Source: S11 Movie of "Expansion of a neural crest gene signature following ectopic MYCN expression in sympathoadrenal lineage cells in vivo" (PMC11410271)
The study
The authors use zebrafish carrying dbh:EGFP-MYCN, which makes EGFP-tagged human MYCN in cells of the sympathoadrenal lineage, to ask how this oncogene affects the early development of these neural crest-derived cells. Fish with dbh:EGFP alone are the controls.

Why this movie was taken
An anaesthetised, agarose-mounted dbh:EGFP-MYCN; sox10:mRFP larva was filmed by confocal microscopy (20x, 28°C). The sox10 reporter makes membrane-bound mRFP; sox10 is a neural crest marker. The developing superior cervical ganglion was cropped from the whole-view movie; the methods give a cube of 60 µm per side centred on it. Only the computed colocalization channel is shown (single panel, yellow): pixels where EGFP and mRFP both exceed thresholds set from control larvae. Yellow is therefore not a separate dye. The caption gives about 70 to 118 hours post fertilization; the printed clock runs from 0 to about 41 h 24 min in the last usable frame, so the exact end age is unsure. No scale bar or body axes are shown.

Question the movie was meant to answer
Where and when do the EGFP-MYCN and sox10 reporter signals overlap in the ganglion region, and does this overlap change over time?

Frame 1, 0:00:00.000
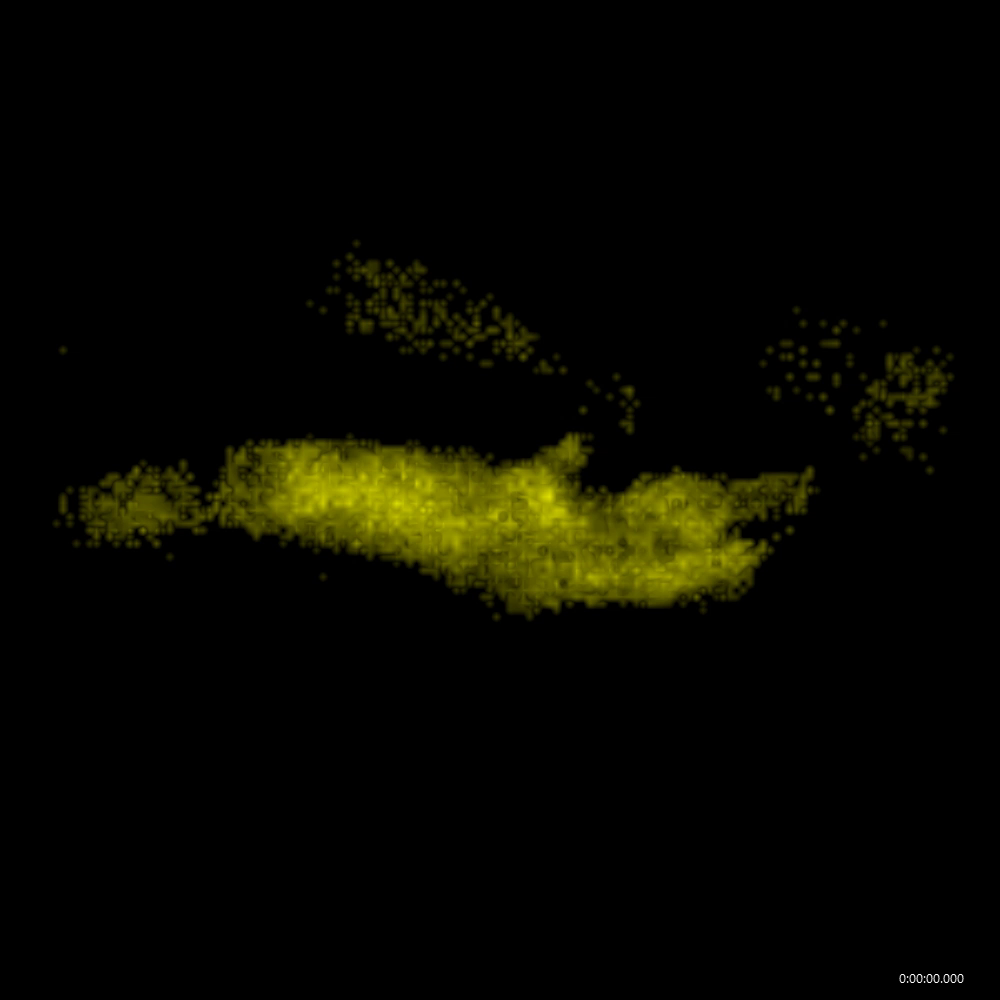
Sympathoadrenal cells descend from trunk neural crest. In other work, crest cells carrying the transcription factor Sox10 migrate to the dorsal aorta, where BMP signals switch on noradrenergic genes such as dbh. Sox10 then normally falls as cells become sympathetic neurons, while glia and their precursors retain it. MYCN supports proliferation of these progenitors and usually declines as they mature. Here the dbh promoter keeps human MYCN switched on, so the movie asks whether cells that have begun the noradrenergic programme still carry a crest-type reporter, and for how long.

At about 70 hpf, the ganglion region already contains substantial overlap of EGFP-MYCN and sox10:mRFP. It forms a continuous elongated band, strongest in patches along its length and forked at one end, with only weak, speckled overlap in separate groups nearby, where one or both reporters probably barely exceed threshold. Many cells here may therefore be in a transitional, crest-like state. However, MYCN fusions are expected in nuclei and mRFP in membranes, so overlap could also come from closely packed neighbours, such as glia against neuroblasts, and long-lived mRFP can outlast sox10 transcription. Cells carrying only one reporter are invisible here, so the band does not show the whole ganglion.

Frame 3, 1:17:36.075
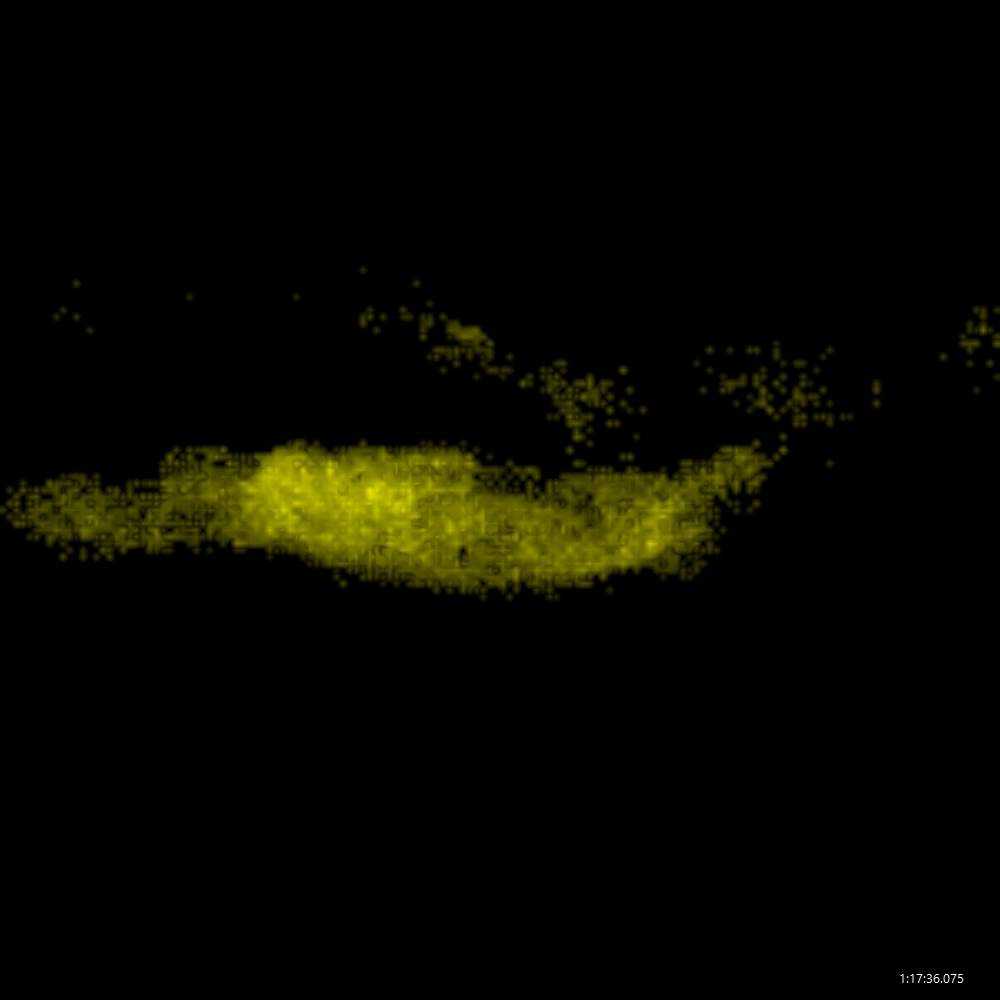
The ganglion's cells keep the EGFP-MYCN/sox10:mRFP overlap while their arrangement shifts. The band stays continuous for nearly 78 minutes, but the short spur on its flank is gone by about 39 minutes and does not return, and the forked end becomes a single tapering tip. The strongest overlap, earlier spread in patches, now lies mostly in the half away from that tip, and a weak bridge joins the formerly near-separate group at that end.

Stable fluorescent proteins usually last many hours, so these changes are too fast to be read as cells switching sox10 off. More likely, cells or their processes are shifting against each other, which changes how nuclear EGFP-MYCN and membrane mRFP line up; single cells cannot be followed to test this. The whole band also shifts lengthwise, probably from larval growth or drift, so directed migration cannot be inferred. The faint groups beside the band keep changing pattern, as expected for signal near threshold.

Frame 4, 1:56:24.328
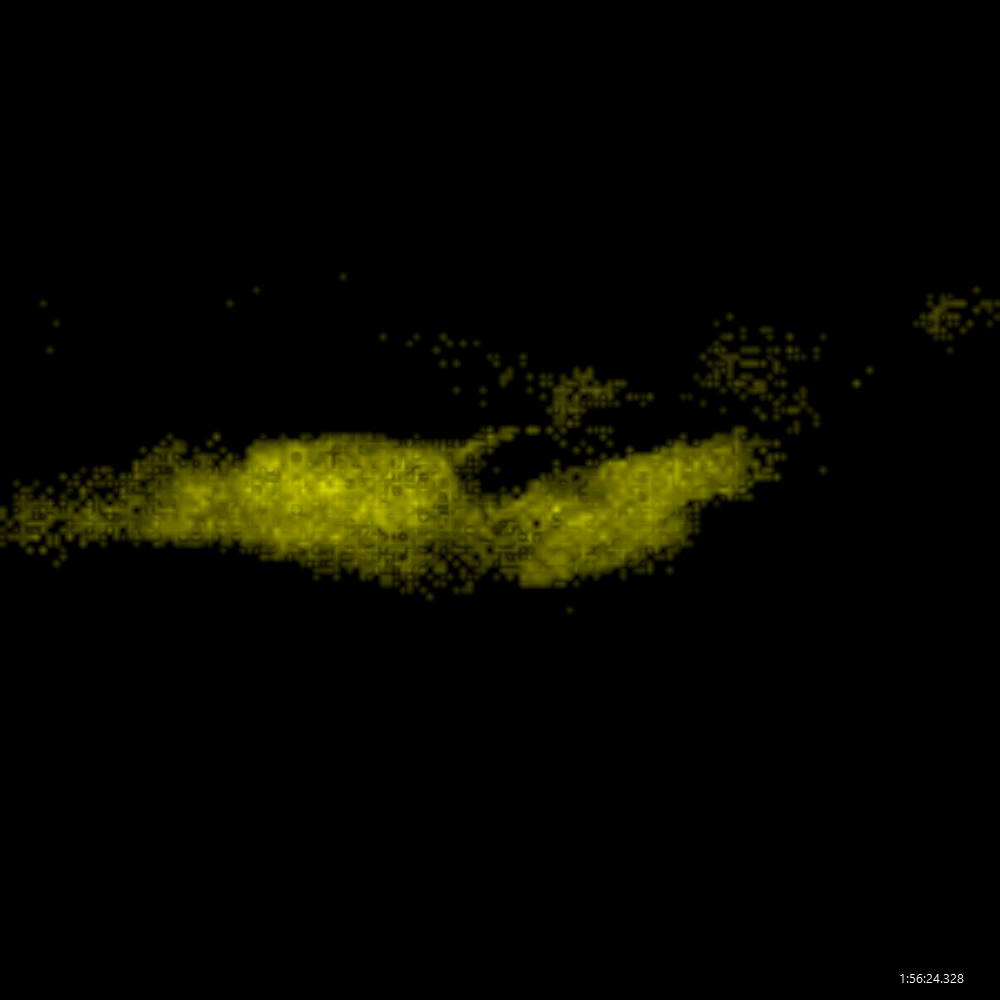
The ganglion's overlapping cells now resolve into two compact groups, joined by a weak, speckled waist where the band was well filled 39 minutes ago. The group toward the tapering tip has gained overlap along its length, while the brightest patch in the other group has dimmed somewhat and the bridge beyond it has thinned to speckle. Gain in one place and loss in another, within such a short time, again favours cells rearranging or changing depth over a shared loss of sox10 reporter. Whether cells left the waist or only fell below threshold cannot be told here.

A thin strand now arches from the larger group's flank toward the faint cells beside it, above the widened notch. This larva's separate EGFP channel shows the same strand, so EGFP-MYCN signal really extends along it rather than staying in nuclei. It could be a process of a double-labelled cell or the stretched edge of a cell leaving contact with its neighbours; either would carry membrane mRFP too.

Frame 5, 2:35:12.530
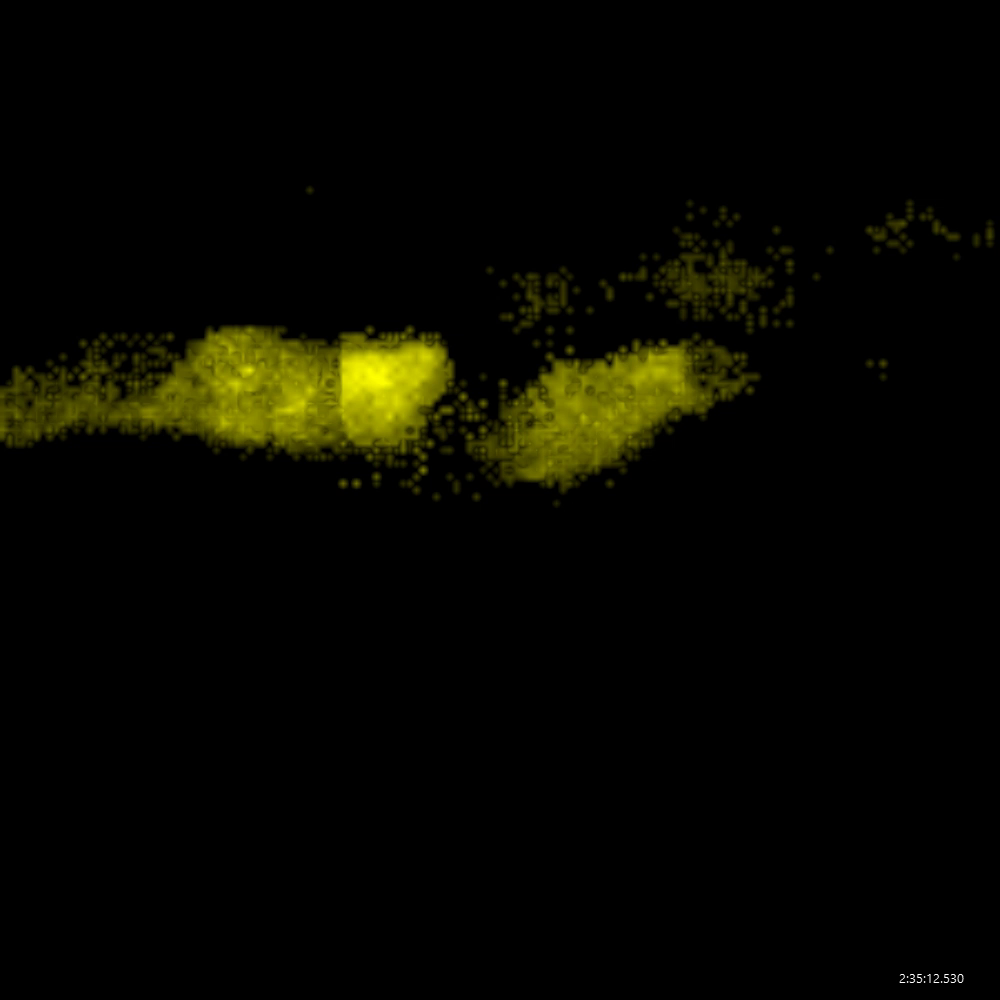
The ganglion's two groups of overlapping cells have now almost separated: the weak waist has thinned to scattered specks over 39 minutes. The waist is also dim in this larva's EGFP channel, so the cells there have moved apart or out of depth, or carry little EGFP-MYCN; a fall in sox10 reporter is not the reason. The arching strand is gone too, from EGFP as well, so it was a short-lived contact or stretched edge rather than a lasting process.

The compact, very bright patch at the larger group's end facing the gap is not a biological event. Its straight inner border is where a flooded image tile begins in the mRFP channel: everything beyond it, including the waist and the smaller group, reads far above the mRFP threshold in this frame. Overlap on that side therefore maps EGFP-MYCN alone and says nothing about sox10 reporter there. Only the part of the larger group outside the tile still reports both reporters.

The main groups and their faint neighbours shift sideways together by about 6 µm, pointing to whole-tissue movement or drift rather than migration.

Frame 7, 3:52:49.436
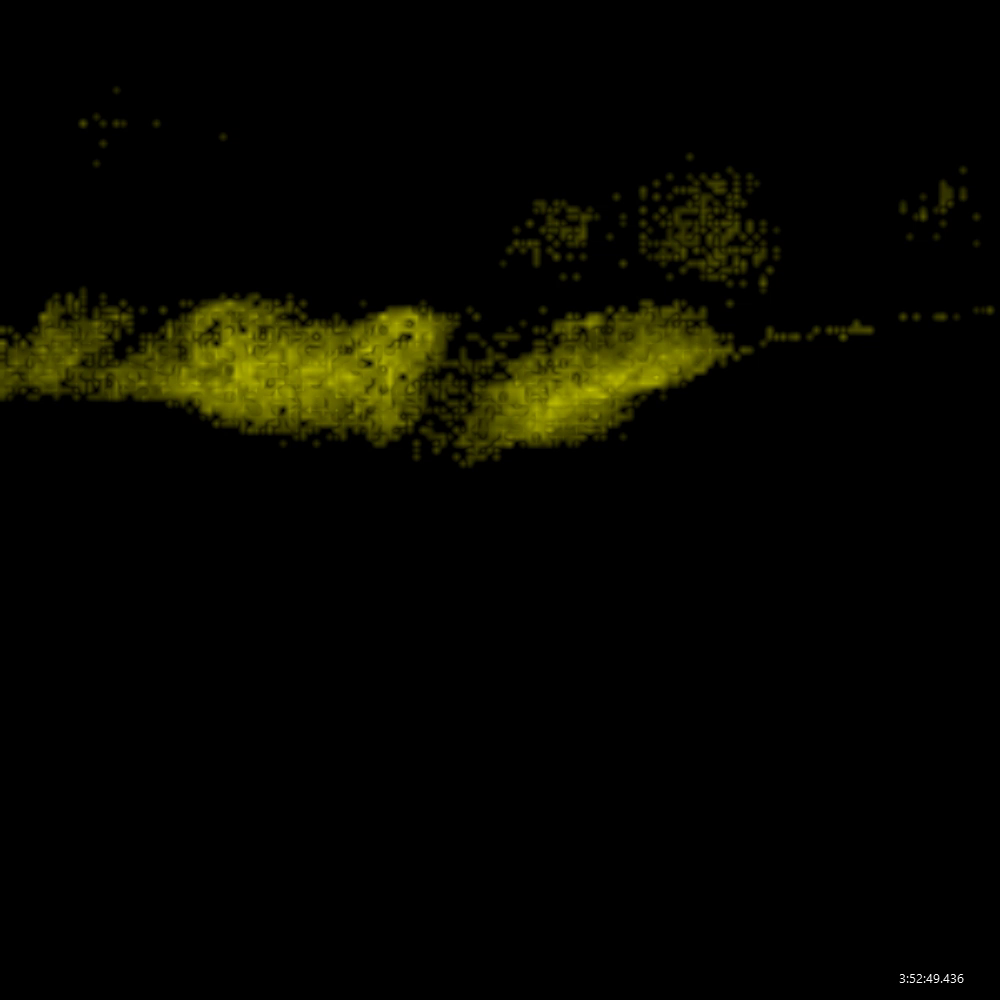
The ganglion's two groups of overlapping cells stay nearly clear of each other for about 39 minutes, then the waist refills with weak, speckled overlap. This reversal argues against steady separation, but the refilling is slight: in this larva's EGFP channel a dim gap still lies between two bright groups, so they remain distinct. The very bright patch is gone by 3:14, when mRFP is imaged normally again. Overlap across the larger group is then weak because mRFP reads low while EGFP-MYCN hardly changes, and it partly recovers by 3:52. A dip and rebound this quick suits altered depth or imaging better than sox10 reporter turnover.

In the smaller group, the strongest overlap now lies along its long axis, perhaps because its cells are elongated or aligned. A thin, broken thread appears beyond its tapering tip and by 3:52 reaches from the tip toward the edge of the crop. The EGFP channel shows it as a continuous thread alongside an mRFP-labelled tract, so it is probably a neurite or other process following a nerve, with EGFP-MYCN signal outside the nuclei. An existing process may simply have come into view, so outgrowth is unproven.

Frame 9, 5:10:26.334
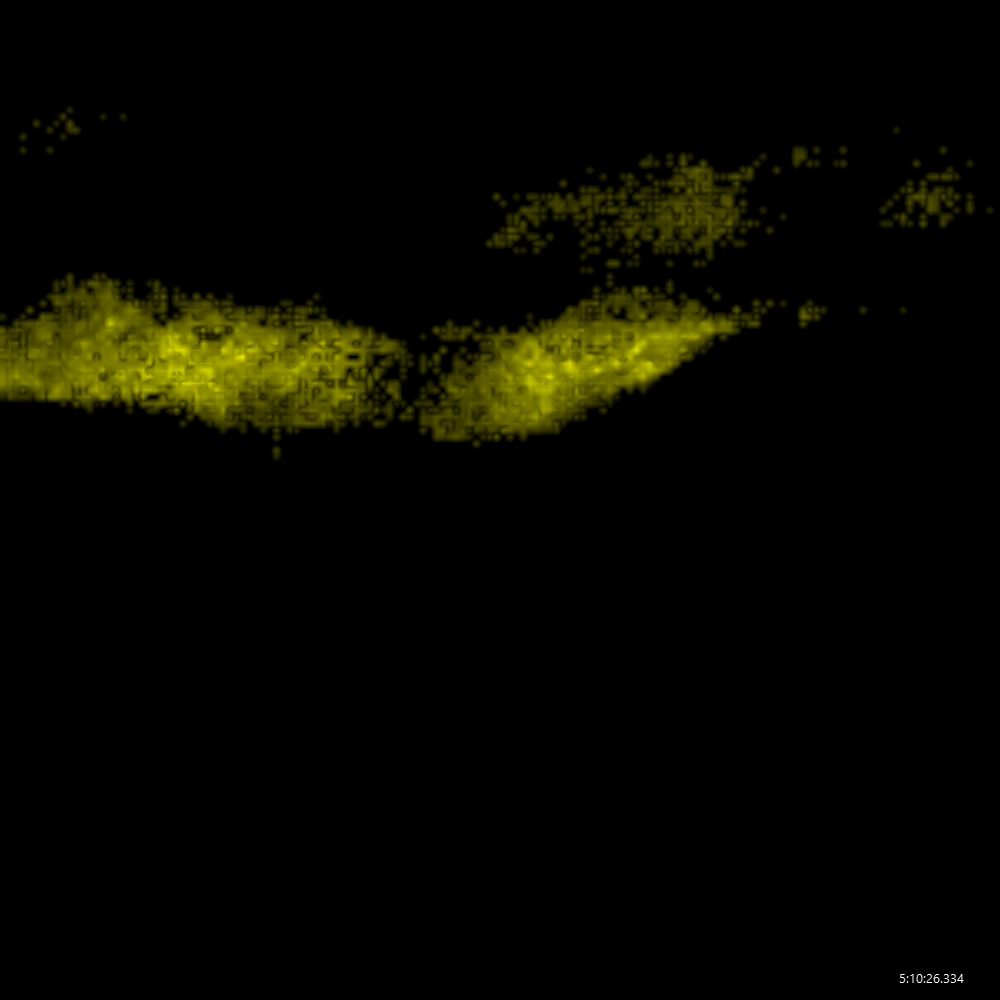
The ganglion keeps both groups of overlapping cells, with no general loss of EGFP-MYCN/sox10:mRFP overlap after about five hours. The waist has thinned again to a narrow gap with only specks. Its repeated clearing and refilling suggests a persistent boundary where overlap hovers around threshold, rather than progressive separation.

Within the larger group, the end facing the gap loses its bright patch and becomes speckled, while overlap strengthens farther back and fills the formerly weak bridge to the neighbouring group. Cells shifting position or depth could cause this redistribution, as could uneven reporter change; the smaller group stays strong along its length.

The thread beyond the tapering tip breaks down to a few specks, so the frames no longer support sustained outgrowth, though a thin process may persist below threshold. The two faint groups alongside now join through weak overlap. Reporter accumulation or closer cell contact is possible, but signal this near threshold cannot establish newly double-positive cells.

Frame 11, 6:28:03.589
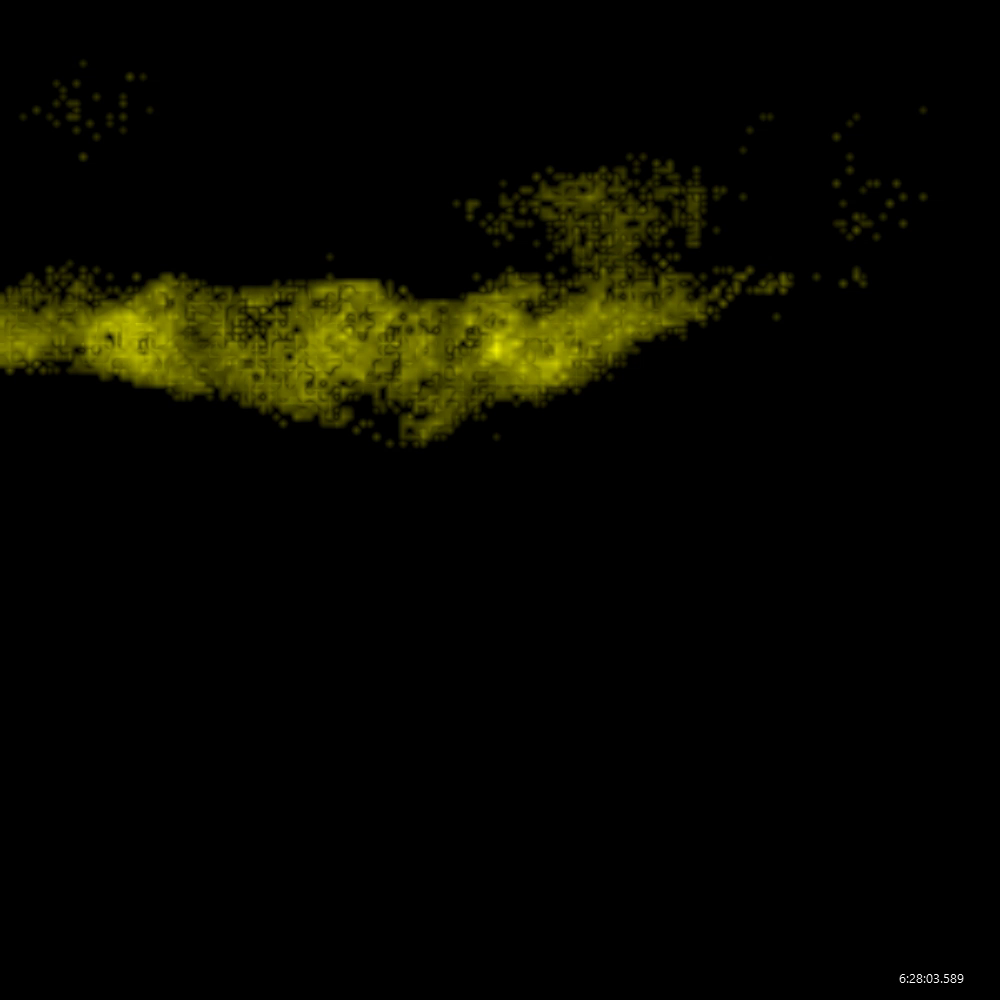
The ganglion's overlapping cells form one continuous band again. Weak EGFP-MYCN/sox10:mRFP overlap spans the gap by 5:49, and by 6:28 the waist is broadly filled at a level approaching that of its neighbours. This is fuller than the earlier refilling, so my idea of a persistent boundary hovering around threshold now looks too simple. Cells or their processes probably closed up there or shifted in depth. Rising reporter could contribute, but overlap falls elsewhere: the smaller group's tip dims as its strongest overlap moves toward the waist, and the larger group becomes patchier, with a bright cluster near its far end. Such redistribution again argues against a ganglion-wide switch in sox10 reporter.

A small lobe now projects from the waist's flank, perhaps a displaced cell. On the opposite flank, weak overlap links the smaller group to the faint cells beside it, suggesting closer apposition, though not proven contact. Specks persist beyond the tapering tip, consistent with a thin process near threshold but not showing growth.

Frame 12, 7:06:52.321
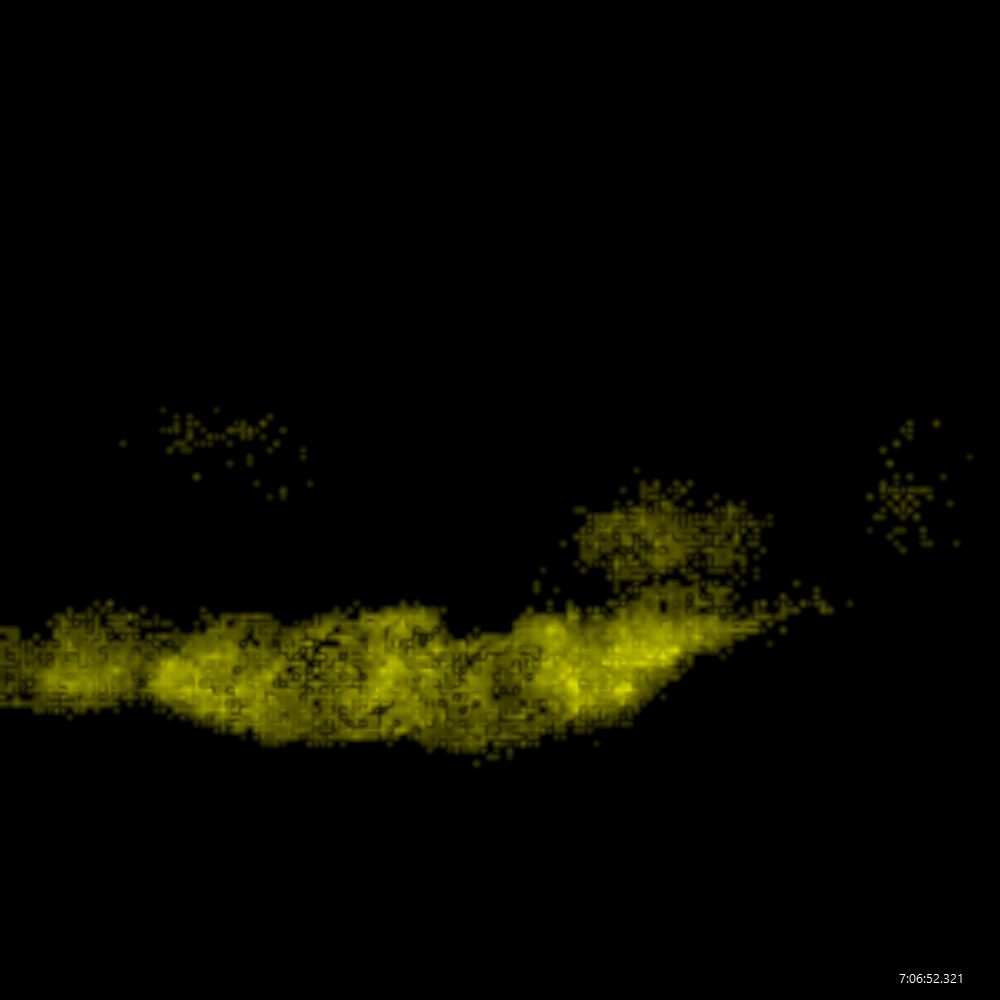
The ganglion is carried bodily by about a third of the crop's width in 39 minutes, roughly 20 µm if the crop spans 60 µm, yet its cells largely keep their arrangement. The faint neighbours are displaced in nearly the same direction by a similar amount, so the larva or its mount probably shifted; independently migrating cells would not stay in step like this.

The waist stays filled and the notch on its flank persists, so the rejoined band has outlasted a large displacement. The small lobe opposite now merges into a smoother margin, weakening my suggestion of a displaced cell. Overlap strengthens again toward the smaller group's tip, reversing the recent dimming, while the link to the faint cells beside it remains weak. Because the shift may also have changed depth or tilt, these local differences cannot be assigned to reporter expression. EGFP-MYCN/sox10:mRFP overlap itself persists through seven hours.

